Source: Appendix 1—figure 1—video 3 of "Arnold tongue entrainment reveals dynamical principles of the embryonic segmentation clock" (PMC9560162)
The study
The authors culture tailbud tissue (posterior presomitic mesoderm) from E10.5 mouse embryos as a quasi-two-dimensional spread ('2D-assay') in a microfluidic chip, give regular drug pulses, and ask how the clock that times somite formation responds.

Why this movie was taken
Most of the study treats each sample as a single oscillator; this movie looks at spatial detail within one sample. It received 2 µM DAPT, a Notch signalling inhibitor, for 30 min in every 170 min. Left (LUVELU): LuVeLu, a Venus reporter driven from the Lfng promoter, reporting Notch signalling; z-stacks taken on a confocal microscope. Middle (PERIOD): local oscillation period from pixel-by-pixel wavelet analysis, colour scale 100–250, in minutes. Right (PHASE): local oscillation phase, colour scale -3 to 3, presumably radians. Flat colour outside the tissue is masked background. Wavelet values are less reliable near the start and end of the recording. The square at top left, empty or filled, probably marks drug pulses, but the paper does not say so. One image every 10 min, clock 00:00 to 19:50 hh:mm. Scale bar 150 µm.

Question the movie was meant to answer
How are reporter signal, oscillation period and phase distributed across the tissue, and how do they change over time during periodic drug pulses?

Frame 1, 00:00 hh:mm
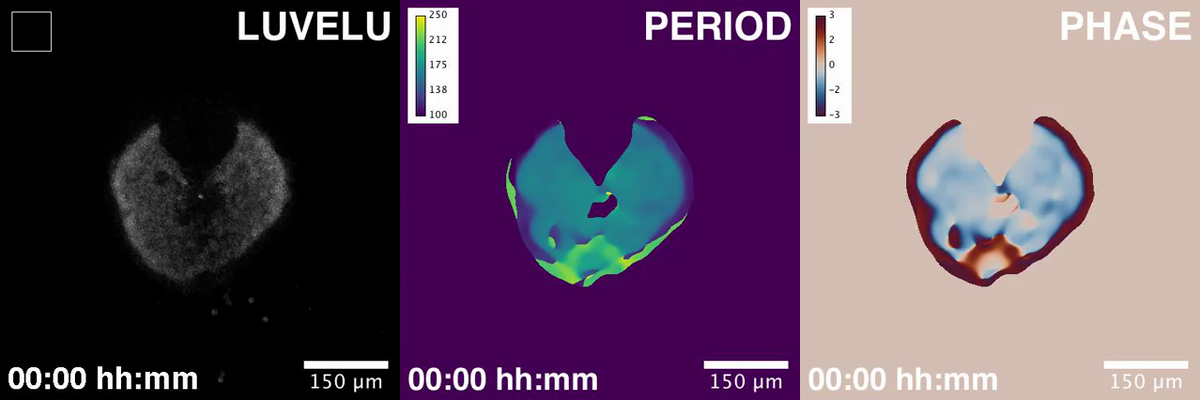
The tissue is a mouse tailbud explant, posterior presomitic mesoderm spread thin, in which each cell carries a segmentation clock. From other work, Hes7 represses its own gene and Lfng after a delay, so both cycle. Notch signalling between neighbours helps drive these genes and keep cells in step, while Lfng in turn modulates Notch. LuVeLu's Venus therefore reports rhythmic Lfng promoter activity, with some lag for protein production and decay. DAPT blocks γ-secretase, which releases the Notch intracellular domain, so each pulse should briefly weaken this input. The test is whether repetition every 170 min pulls the clock away from its free-running period, roughly 140 min in mouse, and whether all regions follow.

At the outset, LuVeLu is modest throughout the explant, somewhat stronger along the outer flanks and weaker near the central cleft. Most interior cells share a similar phase, near −1, and periods around 150–170 min, suggesting local synchrony. The rim sits near ±3, the same point on a wrapped cycle, while a patch at the margin opposite the cleft has a different phase and a longer period, above 200 min. Those differences could be real, but wavelet estimates are weak at the start and at tissue edges, so entrainment cannot be judged yet. The empty square probably means no drug.

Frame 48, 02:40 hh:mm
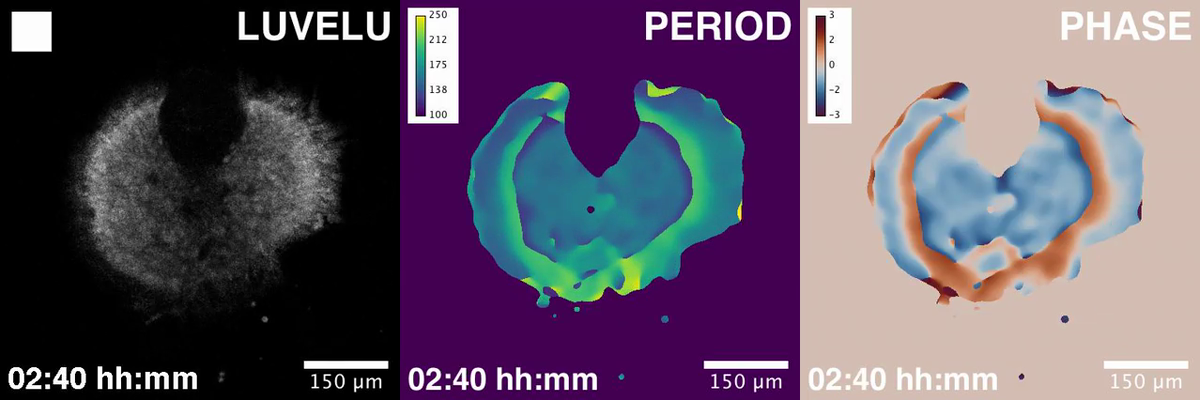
The interior cells complete about one clock cycle together before any likely drug effect. Their phase rises from about −1 through 0, wraps near ±3 around 01:40 and returns to about −1 after 160 min, matching their mapped period. Neighbouring cells keep this common rhythm on both sides of the cleft, consistent with Notch coupling, although a shared starting state could also hold them together briefly.

Meanwhile the explant spreads to about twice its starting area, probably by cell migration and flattening, and LuVeLu strengthens, most clearly along the flanks. Because interior phase is similar at both ends, the brightening probably includes a slower rise in expression or a change in tissue geometry.

The longer-period band, above 200 min in places, lies mostly outside the original tissue edge. Peripheral cells may cycle more slowly, as anterior presomitic mesoderm does, but cells entering previously empty pixels could distort the wavelet fit. The square fills at 02:20, probably marking the first DAPT pulse. It meets the interior cells at about −1.5 to −1.9, in early upswing, and 20 minutes in it is too recent to show its effect.

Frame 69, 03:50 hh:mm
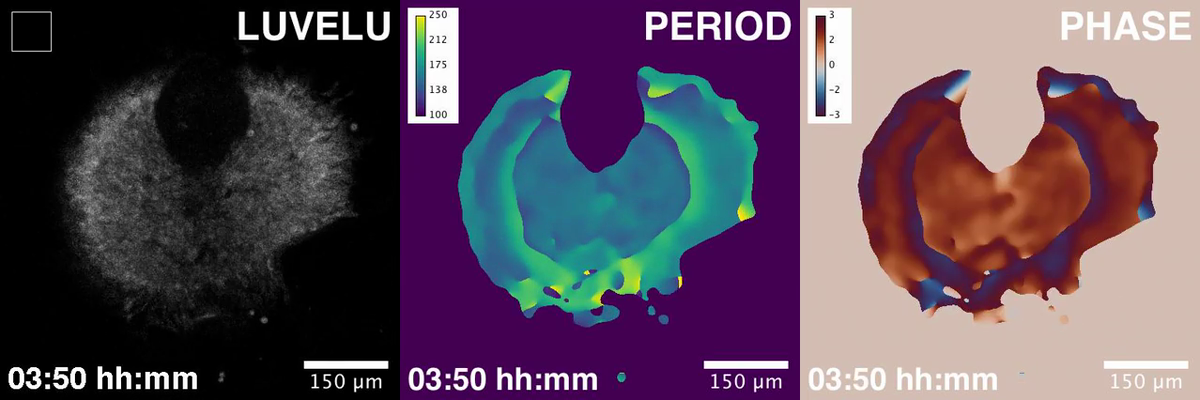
The interior cells carry on through their next half-cycle together, straight through the presumed DAPT pulse, which ends between 02:50 and 03:00. Their phase climbs smoothly from about −1, past 0 near 03:00, to about +2, a pace close to a 150 min period. LuVeLu is strongest around 03:00–03:10 and weaker by 03:50, so phase 0 probably marks the Venus peak. The clock was already near that peak, so an ordinary Hes7-driven downswing could explain the dimming; reduced Notch input might deepen it. No phase jump appears, but wavelet smoothing could hide one.

The slow band starts more than 2 radians ahead of the interior but advances less, and the gap shrinks to roughly 1. The tissue outside it has a shorter period and a phase near the interior's. That, with the band staying put as the explant spreads, weakens my suggestion of slower peripheral cells and favours distortion where tissue entered empty pixels.

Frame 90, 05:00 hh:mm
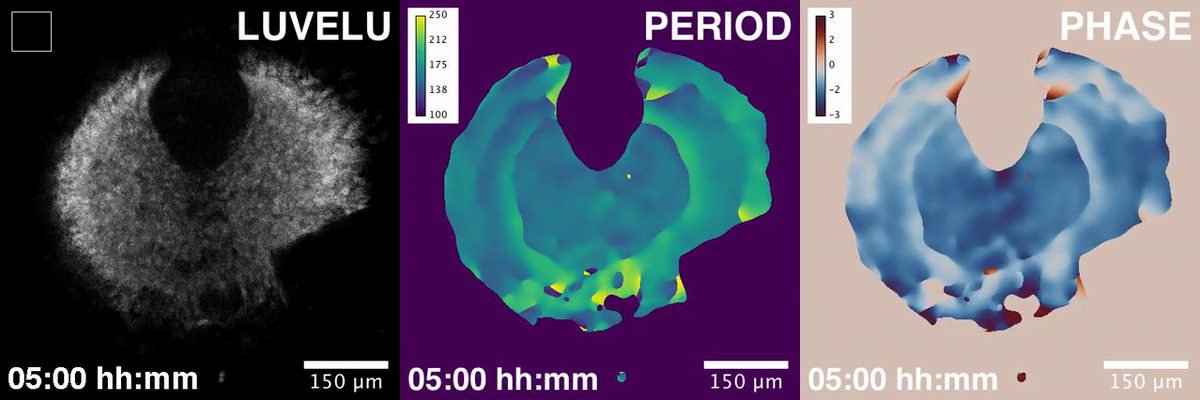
The interior cells pass through the low point of the cycle and start switching Lfng back on, with no drug apparently present. LuVeLu is weakest around 04:00–04:10 and then recovers as interior phase wraps near ±3 and reaches about −1.5 by 05:00. This supports reading ±3 as the Venus trough. Hes7 decay probably releases the Lfng promoter, and the recovery shows that one DAPT pulse did not lastingly block reporter expression. The pace still fits roughly 150–155 min, so no shift toward 170 min is evident.

The flank opposite the lateral notch brightens before the centre and is already near −0.7, leading the interior by somewhat under 1 radian. The outermost cells on the notch side show no such lead, at about −1.8, so the outer tissue does not share one timing. In intact presomitic mesoderm, waves normally run from posterior to anterior, so if the leading flank is more anterior, its lead is unexpected. Continued spreading or rising expression there may contribute. The abrupt phase step at the original tissue edge has no matching break in LuVeLu, again favouring a wavelet artefact.

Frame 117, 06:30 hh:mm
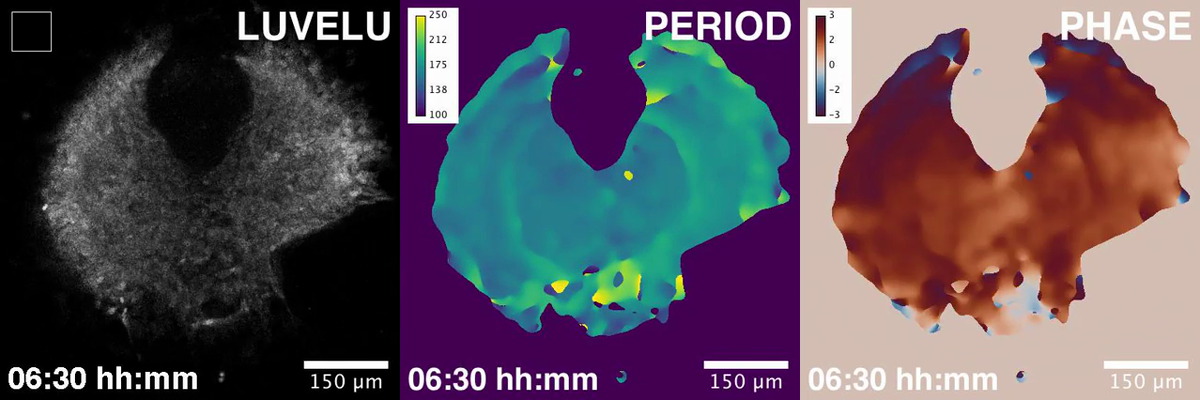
The interior cells complete another LuVeLu rise and begin to fall, and the presumed second DAPT pulse (on from 05:10, off by 05:50) again meets them as they approach their peak. Interior phase passes 0 around 05:40, roughly 160 min after its previous pass, then nears +2 by 06:30 as LuVeLu dims. Weaker Notch input could help end the Venus peak, but Hes7 repression alone would do the same. The two pulses arrive at fairly similar phases, about −1.7 and then −1.2, as entrainment would require. In the study's DMSO control explant, cycles last about 137 min and the second pulse arrives about a quarter-cycle later than the first. Two pulses here still cannot separate locking from coincidence, because this explant was already somewhat slow.

The flanks now clearly differ. One flank is wrapping near ±3, while the flank projecting beside the lateral notch lags near +1 to +1.5 and remains relatively bright, which suggests a real regional delay. A central strip below the cleft also lags slightly. Elsewhere, the phase step at the original edge fades and mapped periods converge, which could reflect synchronization or simply a weakening wavelet artefact.

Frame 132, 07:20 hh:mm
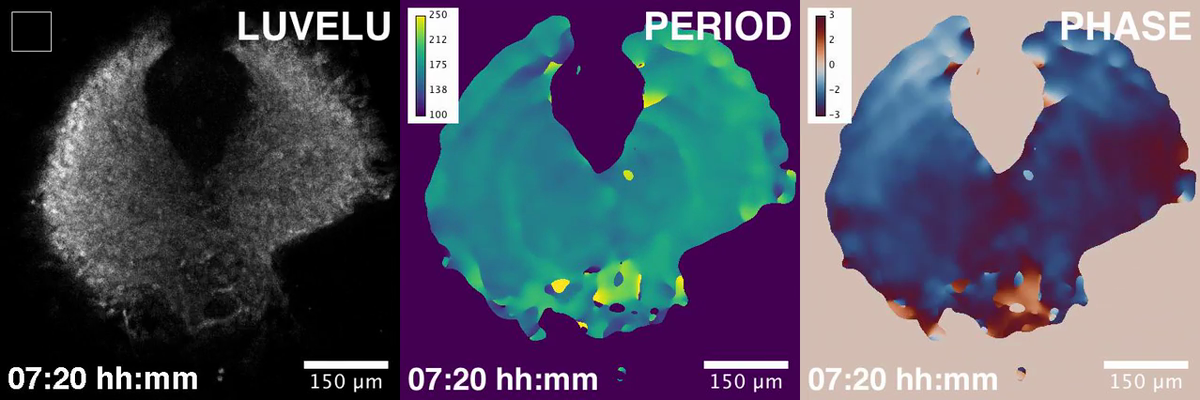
The interior cells pass their third LuVeLu trough and begin the next Lfng upswing while the presumed drug marker stays off, probably as Hes7 repression lifts and Notch input is again available. Their phase goes from about +2 through the wrap near 07:00 to around −3 or −2.5. That wrap comes roughly 320 min after the one near 01:40, averaging 160 min per cycle. Mapped interior periods remain near 160–170 min, so any pull toward 170 min is still small.

The recovery sweeps across the explant. The flank opposite the lateral notch wraps first and brightens, with its arm beside the cleft near −1.5, while the notch-side flank dims and is only now wrapping. Reporter and phase therefore agree on a real lag of about 1–1.5 radians, roughly 25–40 min. The two sides may differ in cell maturity or starting phase; coupling has not erased this. The central strip's lag is small by now. The perforated margin opposite the cleft still lags, with long mapped periods, but gaps and moving cells make that estimate unreliable.

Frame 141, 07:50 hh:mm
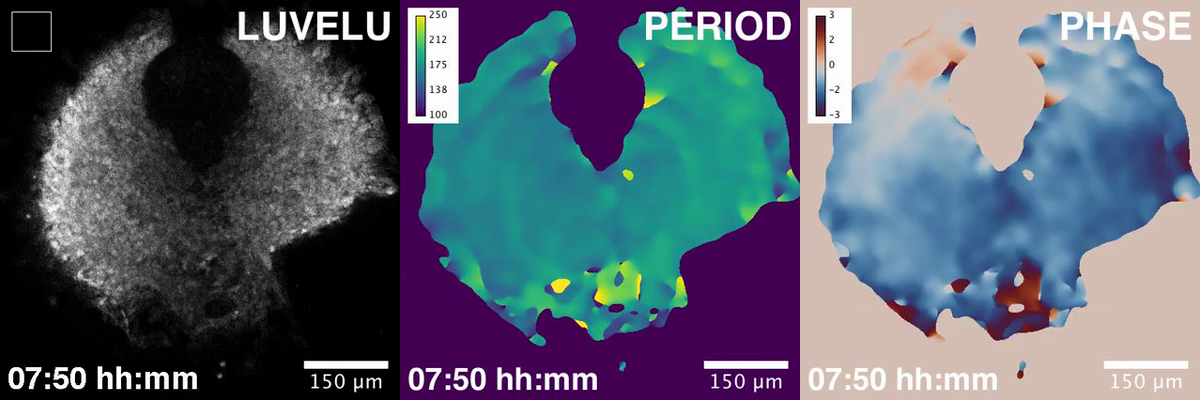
The interior cells switch Lfng on more strongly as they leave the trough, with no drug apparently present, so Hes7 repression has probably lifted while Notch input persists. Interior phase moves from around −2.6 to roughly −1.8 to −1.3, about what a 160–170 min cycle predicts for 30 min, and mapped periods barely change.

Both flanks brighten, but the one opposite the lateral notch stays ahead near −1, and its arm beside the cleft has reached 0, so those cells are at or near their Venus peak. Much of the notch-side flank is only around −2, and its tip has only just passed its trough. This moving front need not be a signal passed between cells; neighbours with fixed phase offsets would produce it too.

If the schedule holds, the third DAPT pulse is due around 08:00 and will catch these regions at different phases, testing whether a shared pulse narrows their offset. The perforated margin remains dim and well behind, near +2.

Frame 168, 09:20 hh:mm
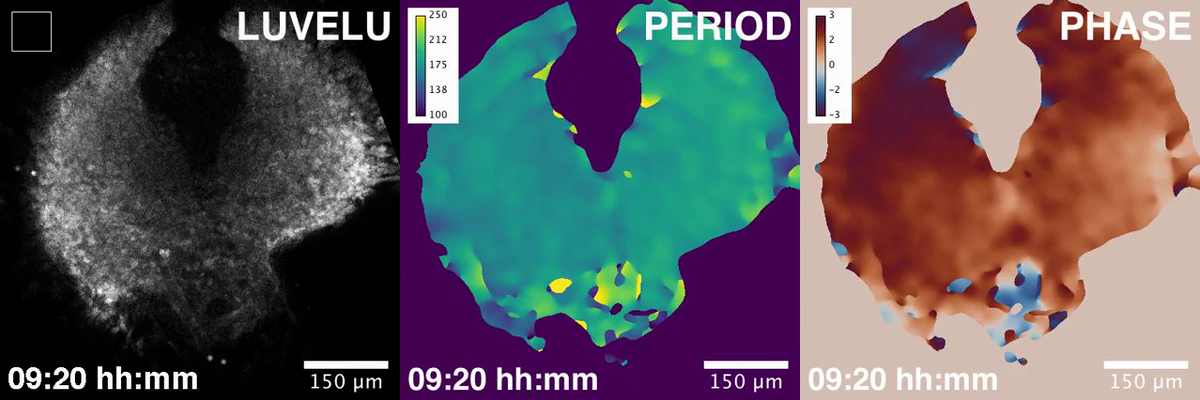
The interior cells reach their next Lfng peak and turn down as the presumed third DAPT pulse arrives on schedule (on at 08:00, off by 08:40). Interior phase crosses 0 around 08:30, roughly 170 min after the 05:40 crossing, and mapped periods lengthen slightly toward 170–180 min. The pulse begins near −1 to −1.4, almost exactly the phase found at the second onset. That fits locking. In the study's DMSO control explant, cycles still last about 137 min and successive pulses fall roughly a quarter-cycle later each time, so a 170 min spacing of pulses does not by itself produce this recurrence. One explant of each kind, and smoothed estimates, still leave differences between samples possible.

The shared pulse does not visibly narrow the regional offset. Cells beside the cleft on the leading flank were already past their peak and now wrap near ±3, dimming. The notch-side flank was still in upswing, crosses 0 only around 09:00, and is bright near +0.5 to +1. This gap of more than 2 radians suggests that different regions could follow the drug with separate phase offsets, or that three pulses are too few to align them. The perforated margin remains out of step, but poorly measured.

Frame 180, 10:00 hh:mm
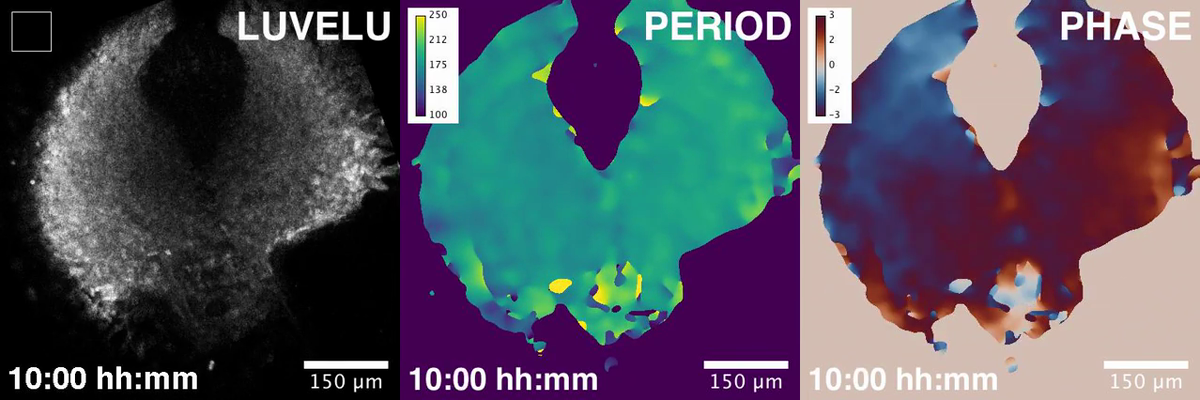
The interior cells run down to their fourth LuVeLu trough and begin to turn, with no drug apparently present. Hes7 repression probably keeps Lfng low here, since Notch input has had an hour or more to recover since the pulse. Interior phase climbs from about +1.5 to +2 and wraps around 09:55–10:05, some 175–180 min after the wrap near 07:00. Earlier wraps averaged 160 min apart, so the cycle has lengthened to the drug interval or slightly past it. Entrainment predicts the lengthening. The study's DMSO control explant keeps its roughly 137 min cycle at this age, so ordinary ageing of the culture does not readily explain it, although explants may differ.

The regional order survives. On the leading flank, the arm beside the cleft is already near −1.5 and LuVeLu is recovering along the outer edge, while the notch-side tip is still around +2. On the notch side, cells beside the cleft wrap before those farther out, so the trough passes outward. Flat tailbud explants in other work make such outward waves, with posterior-like tissue central (PMC8048467), which would fit here if the cleft region is more posterior.

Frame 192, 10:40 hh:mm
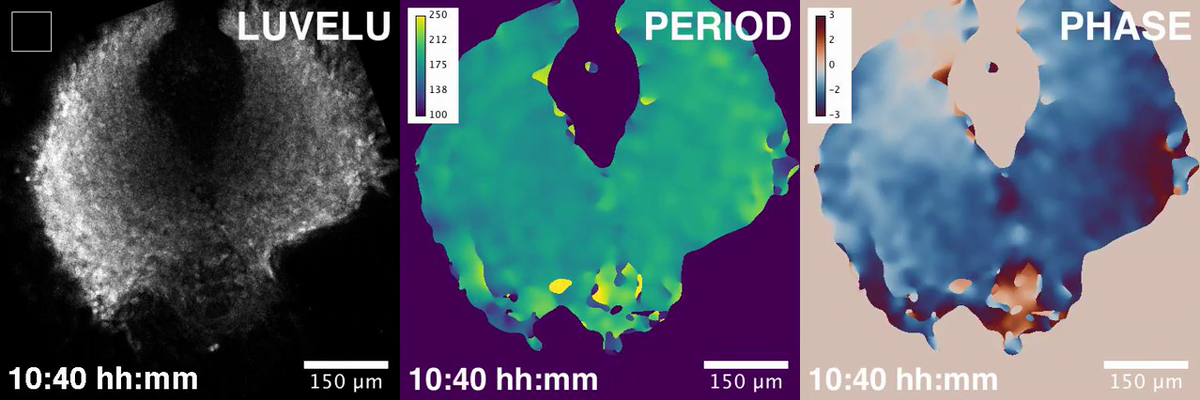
The interior cells leave their fourth trough and switch Lfng back on, probably as Hes7 repression lifts while Notch input is available; no drug appears to be present. LuVeLu recovers most strongly along the leading flank. Interior phase moves from the wrap to about −2, roughly what a 170–190 min cycle predicts for 40 min, and mapped periods range from about 175 to 190 min. If the next pulse comes around 10:50, it should find these cells near −1.5, much as the third pulse did or slightly earlier in the cycle. That recurrence is what a locked clock should show, but mapped periods already reaching past 170 min warn that the match may not last.

The regional order persists: on the leading flank, the arm beside the cleft nears 0, while the notch-side tip is only now wrapping, still about 3 radians behind. A small patch just below the cleft maps near ±3, behind its neighbours, but LuVeLu there is dim and the tissue is uneven, so its fit is probably poor and says little about how the wave spreads.

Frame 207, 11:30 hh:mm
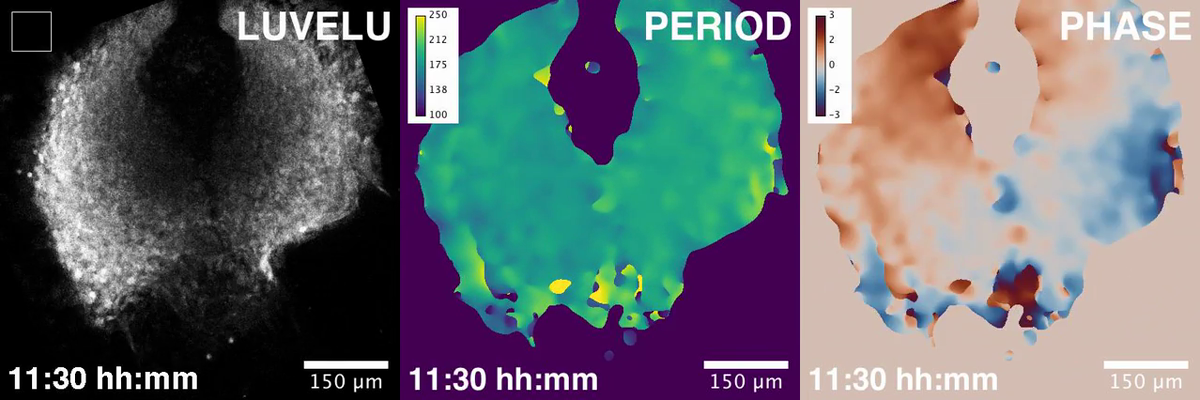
The interior cells reach their fifth LuVeLu peak under the presumed fourth DAPT pulse (on by 10:50, off by 11:30). The pulse starts with most of them near −1.3 to −1.7, close to but slightly behind the phase at the second and third pulses, and they cross 0 around 11:25–11:40, some 180–190 min after the 08:30 crossing. The near-recurrence over three pulses fits pacing by the drug, since the study's DMSO control explant keeps about 137 min and drifts steadily against its pulses. Successive crossings here are nevertheless 160, 170 and then about 185 min apart, so the rhythm keeps lengthening rather than settling at 170 min. Venus still brightens while the drug is on, probably because reporter made from earlier Lfng transcription is still maturing, so blocking Notch need not dim it at once.

The peak again arrives in regional order. Cells in the leading arm beside the cleft are past it, near +1.5 and dimming, while outer notch-side cells remain around −2. On the notch side, cells near the cleft peak before those farther out, as they did at the trough, so a fourth shared pulse has not erased these offsets.

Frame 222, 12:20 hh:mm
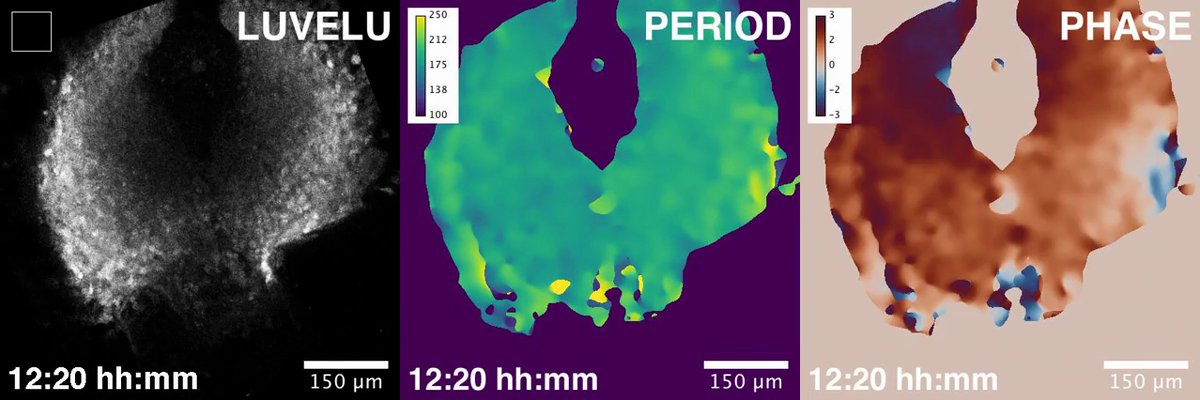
The interior cells shut Lfng down after their fifth peak, about 50 minutes after the presumed DAPT pulse ended. LuVeLu dims as interior phase goes from near 0 to about +1.4 to +1.8, the advance a 185–195 min cycle predicts and short of what 170 min would require. Hes7 repression probably drives this decline; the preceding Notch block might add to it, but there is no phase jump to show that.

The downswing keeps its regional order. The leading arm beside the cleft is dim and now wraps through its trough, while much of the notch-side flank is only around +0.5 to +1.5. Its outermost cells map around −1 to 0, before their peak, yet their LuVeLu is falling instead of rising, so the drug-free interval does not close the gap and their fitted phase begins to part from the reporter.

The small patch below the cleft climbs from about −1.5 to near 0, still trailing. Its sharp boundary, longer mapped period and lack of a clear counterpart in dim LuVeLu suggest a poor wavelet fit.

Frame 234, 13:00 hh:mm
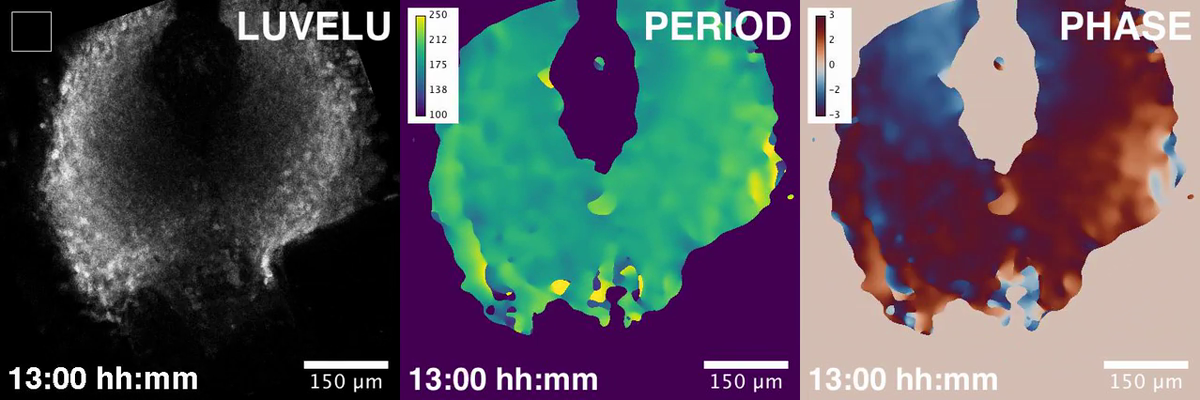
The interior cells reach their fifth LuVeLu trough, with the drug apparently absent for over an hour, so Hes7 repression is probably what holds Lfng low. Interior phase climbs to about +3 and wraps from about 13:00 onward, at least 185 min after the previous wrap and clearly beyond the 170 min drug interval. At this pace they should meet a pulse due near 13:40 at about −2, earlier in the cycle than before. Pacing by the drug would have held that phase steady, so the pulses may be losing their hold on this tissue.

The leading arm beside the cleft is already in upswing, near −2, while notch-side cells next to the cleft are only now wrapping and those farther out are still around +1 to +2. The outermost notch-side cells advance by less than their neighbours and map to periods above 200 min. Maturation toward an anterior state would slow them, but their LuVeLu has fallen to about half its level at 09:00 without a clear new peak, so the long period partly describes a fading signal. The trough again appears to pass outward on this side.

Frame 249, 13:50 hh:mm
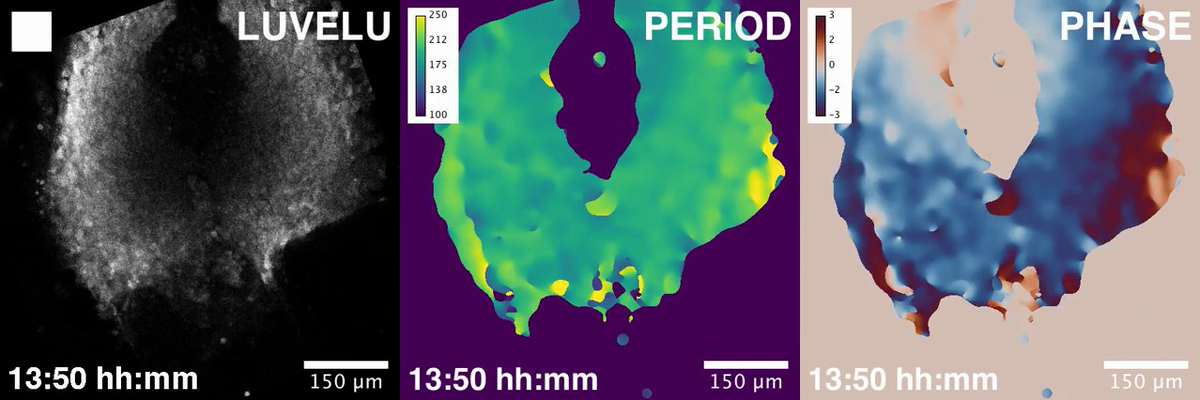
The interior cells switch Lfng back on and meet the presumed fifth DAPT pulse, on by 13:40, during this upswing. Hes7 repression has probably lifted. Their phase goes from the wrap just after 13:00 to about −2 to −2.5 at pulse onset and −1.7 to −2.2 by 13:50. At earlier onsets they were near −1 to −1.7, so this pulse finds them roughly 0.7 radian, or 20 min, farther behind, as their last cycle of about 190 min would predict. The interior is therefore slipping against the drug, though less than an unpaced clock might, and the pulse is too recent to show an effect.

LuVeLu brightens slightly in tissue nearer the cleft while the outer edges dim. Cells in the leading arm reach phase 0, and cells across the cleft approach −1, while much of the outer notch side is only nearing its wrap. The leading flank's outer rim also trails its interior, near −2.5 to ±3, with periods of about 200 min or more. An inner-to-outer delay on both flanks strengthens the case for an outward wave, probably with slower, more anterior-like cells outside, although edge movement and the falling signal could exaggerate it.

